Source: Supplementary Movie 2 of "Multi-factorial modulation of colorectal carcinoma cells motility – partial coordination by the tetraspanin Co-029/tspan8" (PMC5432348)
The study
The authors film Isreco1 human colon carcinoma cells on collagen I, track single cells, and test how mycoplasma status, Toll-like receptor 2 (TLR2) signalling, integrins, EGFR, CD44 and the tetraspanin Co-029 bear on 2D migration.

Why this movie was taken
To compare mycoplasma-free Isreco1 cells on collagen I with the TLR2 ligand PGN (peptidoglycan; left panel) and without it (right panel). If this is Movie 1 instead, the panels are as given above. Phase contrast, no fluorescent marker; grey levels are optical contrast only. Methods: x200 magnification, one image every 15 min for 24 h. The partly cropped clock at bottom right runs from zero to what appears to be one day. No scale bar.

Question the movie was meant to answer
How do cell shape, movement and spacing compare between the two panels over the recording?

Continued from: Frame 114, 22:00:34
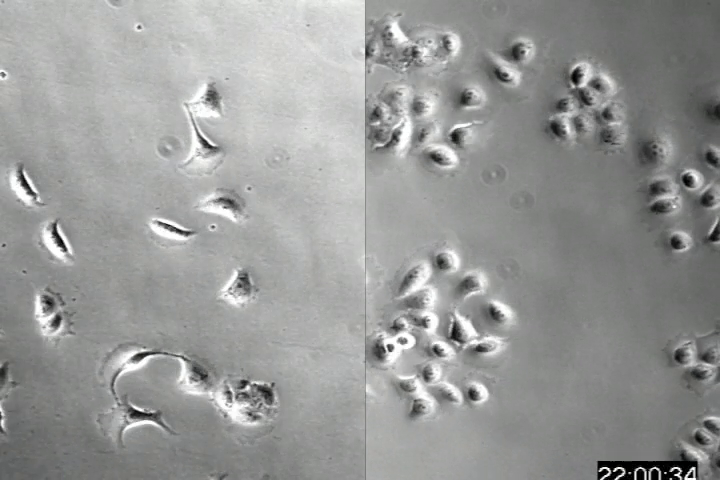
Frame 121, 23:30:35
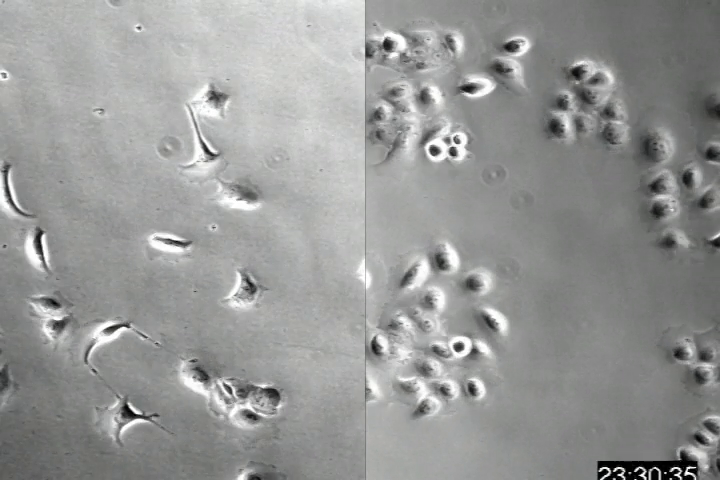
Opposed traction now strains the left's three-cell chain almost to breaking. Its middle Isreco1 cell pulls outward on its convex side, and both links, already narrow arms at 22:00, are drawn into beaded threads by about 22:30. The upper one is barely traceable by 23:30, probably membrane tethers left as the adhesions peel. The newly divided pair narrows its contact as the daughters spread outward. Of the two isolated crescents, the upper stretches into a long arc at the panel edge, while the lower becomes a blunt wedge by 22:15–22:30 and rebuilds its crescent by 23:15, so polarity can be lost and recovered within an hour. The fan cell swings round and reaches the elongated cell above.

On the right, an upper-cluster cell rounds by 22:15 and is double by 23:00; a neighbour then rounds too. A lower-cluster cell, round since 22:15, has not yet divided, while an earlier pair flattens. An isolated oval becomes spindle-shaped and shifts toward its neighbours, but the compact island holds. Dispersed polarity on the left and clustered growth on the right thus persist near the end.

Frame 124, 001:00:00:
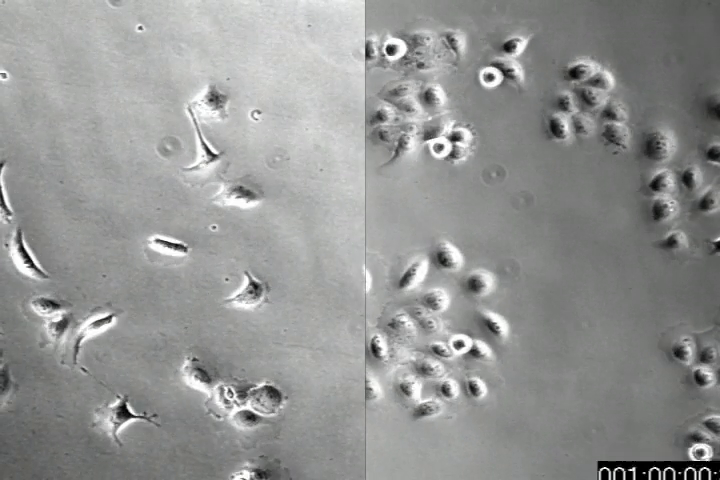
Rupture of its tethers, then recoil, completes the break-up of the left's three-cell chain. By 23:45 the beaded upper thread trails from the middle Isreco1 cell with a free end and no longer reaches the far cell; by 24:00 the thread has been drawn in and the cell has shortened into a crescent, as stored tension would predict. Its spread side nears the neighbouring pair, while a remnant of the lower tether stays on the star-shaped cell, separated from the crescent by a small gap. The lower isolated crescent lengthens and creeps broad side first, and the one above it slips partly out of view.

On the right, the spindle-shaped cell rounds against its neighbour by 23:45, so its shape change probably preceded mitosis rather than migration. Another cell rounds near the lower edge, and the upper pair respreads beside a still-round neighbour. The lower-cluster cell remains undivided, within the roughly two hours seen earlier.

Over the day, both cultures divide, but left-hand cells polarise, separate and disperse more, whereas right-hand cells mostly stay clustered. Differing density and unconfirmed panel identity prevent attributing this to PGN from the movie alone.

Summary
Isreco1 cells on collagen I alternate between spread crawling and rounded division. From other work, protrusion and integrin adhesion advance the front, myosin retracts the rear, junctions hold neighbours together, and focal adhesions are dismantled at mitotic entry (PMC9106588). At 00:00 several left-hand cells were already polarised, whereas most right-hand cells were compact and partly in islands. Division began on the right within 30 minutes and recurred there; in the left chain a cell divided by about 05:00, and most isolated left-hand cells rounded and divided between 06:30 and 10:00. Left-hand sisters often repolarised and parted (10:45, 12:15 and 16:30). The left's lower cluster sprang a gap by 10:45 and hollowed into rings by 13:15, which broke up from 13:45 to 17:30; some cells then formed a new chain by 19:30, which broke by 24:00. Right-hand daughters mostly respread in place, enlarging clusters, and a lobed clump flattened into a compact island of about eight cells that held. Traction and tension are inferred from shape and recoil, not measured.

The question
The movie answers this clearly for shape and spacing, and fairly clearly for movement. Left-hand cells are more often crescents, fans or tailed cells with concave rears, and become scattered; right-hand cells are mostly ovals in growing groups (00:00, 06:00, 13:15, 19:30 and 24:00). The first hour shows no difference in movement. Over the whole day, separate left-hand cells or pairs shift by a median of about a fifth of a cell length per hour, against under a tenth on the right. After six hours the left-hand cells' footprint shares only about 18% of its combined area with its earlier self, against about 49% on the right. Crawling is still slow, with pauses for division and reversals of polarity. The footprint includes shape change and crowding, and the contrast remains after allowing for chance overlap at the higher right-hand density. The shape contrast predates recording, starting density differs, and each condition has one field. If this is Movie 2, the pattern fits the authors' caption that PGN induces motility, and other work in which targeting TLR2 reduced colorectal cancer cell migration (PMC3750391), but the movie cannot establish that cause.

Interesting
First, sister cells on the left often separate after division (10:45, 12:15, 16:30), although the topmost pair does not, whereas most right-hand sisters stay adjacent. This could reflect weaker junctions, stronger traction or contact-induced repulsion. I am fairly sure of the pattern, unsure of the cause. Track sisters at matched density, with E-cadherin imaging and traction microscopy.

Second, the left cluster hollows into rings before breaking (10:45 to 17:30), and a later chain fails through beaded tethers (22:30 to 24:00). Tension may concentrate at a few junctions. The sequence is clear, the mechanism moderately likely. Try laser-cutting links, or mild myosin inhibition.

Third, rounded phases vary from about 30 minutes to about two hours in both panels (short: right isolated cell, 11:30 to 12:00, and left former spindle cell, 09:30 to 10:00; long: right angular cell, 07:15 to 09:15, and left upper cell, 06:45 to 08:45). Checkpoint delay from segregation errors is possible, but entry cannot be timed precisely without a chromatin marker. Confidence is low; image H2B-GFP with faster frames, with and without a checkpoint (Mps1) inhibitor.

